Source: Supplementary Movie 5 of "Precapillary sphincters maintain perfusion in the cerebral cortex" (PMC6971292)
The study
The authors use two-photon microscopy in living mice to examine the place where a first order capillary leaves a penetrating arteriole. They call a narrowing there, encircled by a mural cell, a precapillary sphincter; a wider part that often follows it is the bulb. They test how these segments behave at rest, during whisker pad stimulation and in pathology.

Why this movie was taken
To see individual red blood cells at a precapillary sphincter, using fast resonance frame scanning in one greyscale panel. In this study the vessel lumen is labelled with FITC-dextran (bright) and unlabelled blood cells appear dark. The first and last frames are labelled "Baseline"; the text also cites the movie for periods during and after whisker stimulation, so the label may change. The cells move against the scan direction, which flattens their apparent shape. Scale bar 2 µm. Frame interval, mouse genotype and which vessel segment lies at which end are not stated.

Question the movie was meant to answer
How do red blood cells move through this vessel segment, and what do they look like as they do so?

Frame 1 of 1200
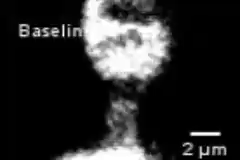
A precapillary sphincter probably links a penetrating arteriole, the broad dextran-filled lumen at the base, to the bulb at the start of the first order capillary. This assignment rests on shape: a neck of lumen roughly 2 µm wide opens into a rounded chamber about 5-6 µm across. An unlabelled mural cell should encircle the neck. When such a cell contracts, it raises resistance steeply and limits the flow and pressure reaching the capillary bed; when it relaxes, as expected during whisker stimulation, it should admit more blood. Mouse red cells are about 6 µm across at rest, so they must fold or stretch to pass a neck this narrow, and the movie can show how they do so.

At baseline the sphincter is narrow but not evidently shut. Dextran-labelled plasma fills the bulb around several dark, curved profiles, probably red cells, and a larger dark region lies beyond them at the far side of the chamber. Plasma signal is weak and patchy along the neck and almost lost where it meets the bulb, which could mean a red cell is plugging the lumen or that the lumen is tightest there. Because the scan flattens moving cells, their outlines are not true shapes, and one frame cannot give flow direction or speed.

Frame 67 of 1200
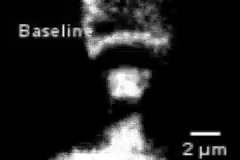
Red cells are crossing the open sphincter at baseline, apparently in single file, with slugs of dextran-labelled plasma between them. Dark gaps spanning the neck appear at changing positions, and plasma at times fills the junction with the bulb. The lost signal there in the first frame was therefore more likely a passing cell than a fixed closure. Now one gap crosses the lower neck, and a wider, arched gap fills the bulb entrance with a compact plasma slug between them.

The arch bulges toward the bulb, as expected if a red cell squeezed by the roughly 2 µm neck spreads as the lumen widens, its front pushed ahead by faster central flow. That would fit flow from arteriole to capillary, but the pattern changes too much between views to follow one cell, so direction and speed remain unproven. The bands' thinness partly reflects the opposing scan. Neck calibre shows no clear change, so the mural cell's tone is probably steady.

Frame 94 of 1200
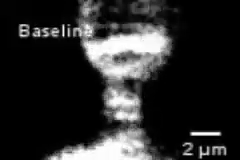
Red cells keep passing the sphincter at baseline in an uneven stream, so the capillary's supply of cells fluctuates even though the opening barely does. The neck holds one or two dark gaps at some moments and an almost unbroken dextran-plasma slug at others; now it carries thin plasma bands separated by partial gaps. Its lumen is about 2.1-2.2 µm wide, slightly wider than the 1.8 µm of the opening views, and the arteriole margin lies about 0.3 µm nearer the bulb. That could be a small spontaneous relaxation of the mural cell. It is far too small and slow to explain gaps that change from view to view, which probably reflect the spacing of arriving cells.

The bulb shows what the cells do once the wall stops confining them. Shortly before this frame, one dark band reached about 4.5 µm across the bulb, roughly twice the neck's width, as expected if a folded red cell springs open through its elastic membrane skeleton. The smaller lens-shaped shadow now has plasma around it, perhaps a cell tilted or partly out of focus. The opposing scan still thins these profiles, and no single cell can be traced through to prove direction.

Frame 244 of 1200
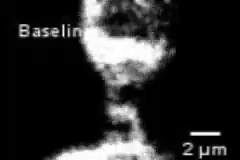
Red cells still cross the sphincter in irregular groups, so the bulb alternates between crowded and plasma-rich states. For part of this interval its dextran signal was dim and mottled, probably from several blurred cells. A funnel-shaped plasma slug then filled its entrance, and now a broad plasma band spans the chamber. These need not be the same slug. One gap briefly blanked the whole upper neck, but signal returned there, which fits a passing cell or short train of cells better than sustained closure.

Two further features stand out. In the current neck, each dark gap leaves a plasma strip along one wall, on opposite sides in turn, perhaps because the cells pass off-centre or tilted; asymmetric "slipper" shapes are known from other narrow channels (PMC10994673). Deeper in the bulb, plasma is brighter along the same wall in about four of five views, while near the neck the two sides are equal. A cell-poor margin could explain this, but the opposite wall is also blurrier, so that side may simply lie partly out of focus. The neck stays near 2 µm wide, giving no sign of a large change in mural cell tone.

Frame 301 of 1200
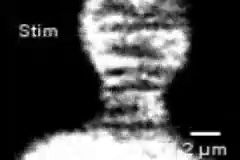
The sphincter is now wide open: under the stimulation label, the neck lumen measures about 4.2 µm, twice its baseline 2 µm. The bulb has also widened, from about 6 to 7.5 µm, and the arteriole bulges about 1.3 µm closer, shortening the neck. The mural cell has probably relaxed as whisker-evoked neural activity lowered its calcium, so the baseline narrowing reflected active tone. Calibre was still about 2 µm in the view just before the label changed. The whole jump falls between two neighbouring views, so it is probably a cut between recordings, and the speed of dilation is unknown.

Until then, red cells crossed as before, sometimes blanking the upper neck. Now many thin, closely stacked dark bands fill neck and bulb, some staggered side to side. Cells are probably passing faster and in greater numbers, less strictly in single file; faster movement against the scan would itself thin the bands. In an ideal tube, this widening would cut the neck's resistance roughly twentyfold, so modest relaxation here could greatly increase capillary supply.

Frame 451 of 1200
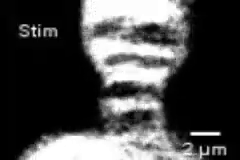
The sphincter stays dilated, which makes this a sustained relaxation rather than a brief opening: the neck measures about 4.1-4.2 µm for most of the interval and 4.0 µm by its end, and the bulb goes from about 7.5 to 7.3 µm. The mural cell probably remains at low tone, with at most a first hint of tone returning.

Red cells still arrive unevenly through the wider neck. Crowded moments with oblique, overlapping shadows alternate with plasma-rich ones, and now four well-separated bands lie along neck and bulb, nearly single file. The dense stack in the last note was therefore probably a passing cluster, not a lasting stimulated state, so it cannot by itself show a higher cell flux.

Single dark gaps still span the dilated neck at times, once nearly blanking its junction with the bulb, as expected for cells wider at rest than 4 µm. They probably need less folding now. In the bulb, one cell is a thin, gently curved band about 4.5 µm across, its thinness partly due to the opposing scan.

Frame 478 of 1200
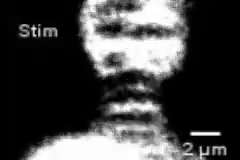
The sphincter is still dilated, giving red cells room to pass beside plasma, and perhaps beside each other, but it has begun to narrow again: the neck is now about 3.7-3.9 µm and the bulb about 7.1 µm, both below their early-stimulation widths. The mural cell is probably regaining tone slowly. At one point two half-width gaps lay staggered on opposite sides of the neck, and short one-sided shadows later appeared in the bulb. Such zigzag packing is known from other narrow vessels, so the near-single file of the last note was only one passing arrangement.

Crowding also came and went: most of the neck turned dim and mottled, probably with overlapping cells, before distinct plasma bands returned. Now a dark arch fills the bulb entrance, again convex toward the bulb. This is consistent with faster central flow toward the capillary but does not prove direction. Farther into the bulb, a band about 5 µm wide has a paler middle, which could be one biconcave cell seen edge-on or two cells side by side.

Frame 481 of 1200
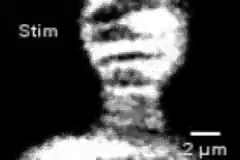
The sphincter and bulb hold several red cells at once, and those in the bulb lie spread wider than the neck would allow them to be if unfolded there. The arch at the bulb entrance gave way to a band about 3-3.5 µm wide, and then a band about 4.3 µm across lay farther into the bulb, gently convex away from the neck, with a fainter, broken cap behind it. These need not be the same cells. Red cells in first order capillaries of mouse cortex were measured elsewhere at about 3-4 mm/s (PMC12634987), fast enough to cross this whole junction in a few milliseconds, so each view probably catches a fresh set. The curvature, with the centre of the band ahead toward the bulb, resembles the parachute shape and is the better hint of flow from arteriole to capillary.

The neck near the arteriole has turned dim and mottled, probably with overlapping or tilted cells arriving next. In the bulb, plasma lies along one side in both recent views while most dark profiles hug the other. The neck is about 3.8 µm wide, so the mural cell probably remains partly relaxed.

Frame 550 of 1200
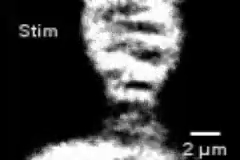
The sphincter is losing part of its dilation while still labelled as stimulated: the neck narrows from about 3.8 to 3.4-3.5 µm, the bulb from about 7.0 to 6.8 µm, and the arteriole margin draws back. Neck, bulb and arteriole change together and keep to one direction, so mural tone is probably returning along the whole junction rather than fluctuating.

The neck is often dim and mottled while the bulb turns plasma-rich, with only two compact cells at one point. The cells probably fill most of the neck's cross-section, leaving little dextran-labelled plasma, and become surrounded by it as the lumen opens. If both segments are round, the same flow should move about fourfold slower in the bulb, where the opposing scan would thin cells less; one profile there reached about 1 µm thick.

Now three tilted bands lie in the bulb, and a bar about 1.7 µm long sits off-centre at its entrance, perhaps a cell folded or seen partly edge-on. Dark profiles now favour the opposite side from before, so the off-centre streaming I described is not a fixed lane. Individual cells cannot be followed across these changes.

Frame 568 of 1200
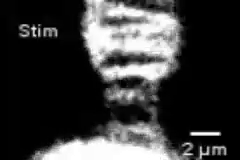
The sphincter is still wide enough to hold several cells but works as a bottleneck for them: the neck is about 3.4-3.5 µm wide and the bulb about 6.7 µm, so the mural cell is probably only partly relaxed now. A cell, or several close together, twice blanked the plasma across most of the lower neck, but signal returned each time, so these were transient passages rather than closure.

Released from the neck, cells can spread widely. One dark band nearly spanned the bulb at about 6 µm, close to a resting mouse red cell's diameter, though its kink could mean two neighbours. Twice a dark profile bent into an arch with its centre leading into the bulb, resembling the parachute shape known from confined flow. Oblique shadows and a thick, smudged cluster then gave way to the present orderly band, about 4.3 µm across.

The current neck gap is narrower, about 2.6 µm, but roughly 1 µm thick, thicker than that bulb band. This weakens my suggestion that flow speed mainly sets apparent thickness: a confined cell probably folds and lengthens along the vessel, or two cells overlap. Direction is favoured by the arches but not proven.

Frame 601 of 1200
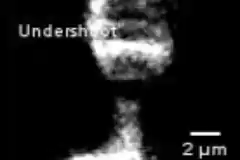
The sphincter is now tighter than at rest: under the "Undershoot" label, the neck lumen is about 1.4 µm wide, against roughly 3.2 µm late in stimulation and 2 µm at baseline. The mural cell has probably contracted beyond its resting tone. In mouse somatosensory cortex, sensory stimulation is known to dilate and then constrict arterioles, and neuropeptide Y acting on Y1 receptors is one identified constrictor (PMC4933561); the movie cannot say what acts here. The bulb has shrunk to about 5.6 µm and the arteriole edge has drawn back about 1 µm, lengthening the neck, so the whole junction constricted. The jump falls between neighbouring views at the label change and is probably again a cut. In an ideal tube, this narrowing would raise neck resistance over twentyfold from the late stimulated state.

Just before, the neck was still wide, and the bulb passed from plasma-rich, with one compact cell near a wall, to crossed by a broad band. Now plasma signal vanishes for about 1.2 µm at the bulb entrance, either a squeezed cell or the tightest lumen. Dim, mottled cells lie beyond it, but a single view cannot show whether flow has slowed.

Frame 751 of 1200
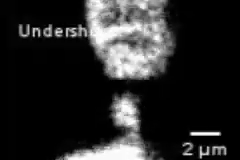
The sphincter stays constricted after stimulation, yet red cells still get through, so the undershoot restricts flow without shutting it off. Plasma outlines a neck of about 1.4-1.5 µm at first and 1.6-1.7 µm later, still roughly a fifth to a quarter narrower than baseline. The bulb, at 5.4-5.6 µm, also remains below its resting 6 µm. Mural tone has therefore probably stayed above rest while easing slightly. In an ideal tube, a neck this narrow would resist flow two to four times more than at baseline.

Dextran-labelled plasma repeatedly returned to the bulb entrance, so the blank in the last note was probably a passing cell. Another gap, about 0.7 µm long, blanks that junction now.

In between, plasma sometimes vanished along more than 3 µm of the neck, nearly its whole length, and came back within a few views. A stretched cell or a close train of cells could fill the lumen like this, and a brief closure cannot be excluded. One bulb profile was about 1.4 µm thick. Tighter folding could lengthen cells in the neck, while slower flow would reduce scan flattening in both segments; paired cells would look similar. Speed therefore remains unproven.

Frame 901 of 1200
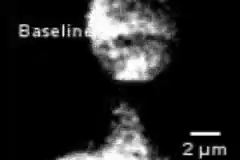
The sphincter tightened further before this label change: plasma slugs in the mid neck narrowed from about 1.6 to 1.3-1.4 µm, and to nearly 1.1 µm toward the arteriole, while the bulb shrank to about 5.2 µm. The undershoot was therefore not fading steadily, and the mural cell probably contracted a second time. Red cells still passed. Dark gaps came and went, sometimes along almost the whole neck, probably stretched cells or close trains. In the bulb, profiles spread to 3-4.5 µm, and one lopsided arch cupped a rounded plasma slug with its crown toward the capillary side, resembling the parachute or slipper shapes known from narrow channels.

Under the new "Baseline" label the neck is not yet back to its first calibre. It flares to about 2 µm near the arteriole, but the mid neck is still only about 1.2-1.6 µm wide and the bulb about 5 µm. The wider mouth could be early relaxation near the arteriole, or a cut to another recording, since it coincides with the label.

Plasma now vanishes for about 1.4 µm at the bulb entrance, probably a passing cell, as before.

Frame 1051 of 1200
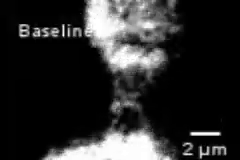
The sphincter relaxes only partly under this label, and mostly at its arteriole end. The lower neck widens from about 1.8 to 2.5 µm and the mid neck from about 1.4 to 1.9 µm, as the arteriole margin advances about 0.5 µm. The end next to the bulb stays the tightest part, at about 1.4-1.7 µm. Mural tone has probably fallen near the arteriole first, so the neck is now a funnel, not the even 2 µm tube of the first baseline. The bulb measures only about 5-5.5 µm, but it is also dimmer with softer walls than before, so the focal plane may have shifted and its calibre is less certain.

Red cells keep squeezing through, and dextran-labelled plasma returned to the bulb entrance more than once, so the blank in the last note was indeed a passing cell. Supply remained uneven: plasma at one point filled the lower neck, and at others vanished along nearly 4 µm.

The current neck adds a detail: its two dark cores are bordered by thin, dim plasma rims, the lower one also capped toward the bulb. The cells are probably folded narrower than the lumen, leaving a lubricating plasma sleeve, although blur could mimic this.

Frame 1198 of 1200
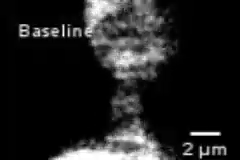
The sphincter keeps its funnel shape to the end without regaining its first calibre. The end next to the bulb stays about 1.6-1.7 µm wide and the mid neck about 1.8 µm, while the lower neck narrows again from about 2.4 to 2.1 µm as the arteriole margin draws back slightly. Recovery has therefore stalled or partly reversed, although the blurred bulb leaves room for a shift in focus.

Plasma supply to the neck swung widely. Several times dextran signal vanished for about 3.5-3.8 µm, through nearly the whole neck and bulb entrance, as it also had earlier under this label. A close train of red cells, one greatly stretched cell or perhaps a white cell could fill the lumen like this. Plasma came back within a few views each time, so these blanks were probably not lasting closure, although brief constriction cannot be excluded.

At other moments the stream was orderly, with compact plasma slugs alternating with dark gaps every 2 µm or so, and one cell spread to about 4.3 µm in the bulb. Now the neck is dim and mottled again, probably with overlapping cells, and a lens-shaped shadow about 1.9 µm wide lies at the arteriole mouth, perhaps a cell about to enter. Individual cells still cannot be followed.

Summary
A precapillary sphincter, identified by shape, sets resistance where a first order capillary probably leaves an arteriole. Its mural cell is unlabelled, so tone is inferred from the dextran-filled lumen. Times are frame numbers because the interval is not stated.

- Baseline (1-299): the neck was about 1.8-2.2 µm wide and the bulb about 6 µm. Red cells crossed mostly in single file, irregularly spaced by plasma.
- Stimulation (301-599): the neck opened to about 4.2 µm and the bulb to 7.5 µm, probably through mural relaxation, then both narrowed steadily to about 3.2 and 6.7 µm while the label stayed on. Cells sometimes staggered or overlapped.
- Undershoot (601-899): the neck was 1.4-1.7 µm wide, tightening again to about 1.1-1.4 µm late on, and the bulb 5.2-5.6 µm. Both were below baseline. Cells still passed.
- Baseline label (901-1199): recovery was partial. The arteriole end of the neck widened to about 2.1-2.5 µm, but the bulb end stayed near 1.6 µm. The blurred bulb suggests focus may have shifted.

Each label lasts 300 frames and calibre jumps at the changes, so these are probably separate excerpts; the speed of dilation and of its reversal was not seen.

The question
The movie answers this partly. Red cells pass the narrow neck in an uneven, mostly single-file stream, probably folded, and they widen in the bulb, where bands reach about 4.5 µm (93, 481) and once about 6 µm (553). With the neck dilated they need less folding and can lie staggered or off-centre (301, 478). Many bands in the bulb curve with their centre leading away from the neck, like the parachute shape known from confined flow (PMC10994673). Of bands clear enough to score, 94 bulged away from the neck and 12 toward it at first baseline, 47 and 17 during stimulation, and 100 and 7 during undershoot; the blurred last part was nearly even. This favours flow from arteriole to capillary, the direction recorded at such junctions elsewhere (PMC12634987). Successive views share no traceable pattern, as expected if cells cross the field between them, so speed cannot be read, and opposing scan flattening hides true shape.

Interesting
1. Plasma is missing from more of the neck when the neck is narrow: about 44% of its length at first baseline, 12-21% during stimulation and about 57-65% afterwards. Blanks over 2 µm long never appeared during stimulation and never lasted more than three sampled views, unlike the stalled cell in the paper's Supplementary Movie 4. Cells probably fill a tight lumen, though a thin lumen also looks dimmer. I am fairly sure flow did not stay blocked, but unsure whether cells slow. Line scans along the axis would measure their speed and dwell time.

2. The neck doubles during stimulation while the bulb widens only about 25% (299, 301). In related work the sphincter dilates most and the bulb least, and bulbs are reported to lack ensheathing pericytes (PMC12634987), so the bulb may widen passively as pressure rises. The contrast is clear here, its cause is not. Imaging mural calcium with both diameters, and locally relaxing one mural cell, could separate these.

3. Plasma in the far bulb lies along one fixed wall whenever the neck is narrow, but switches sides during stimulation (244, 481, 550). Cells may stream off-centre, which could bias how they divide at later branches. However, the dim wall is also blurred, so vessel tilt may explain the fixed side. Fast volumetric imaging and cell counts in daughter branches would test it.

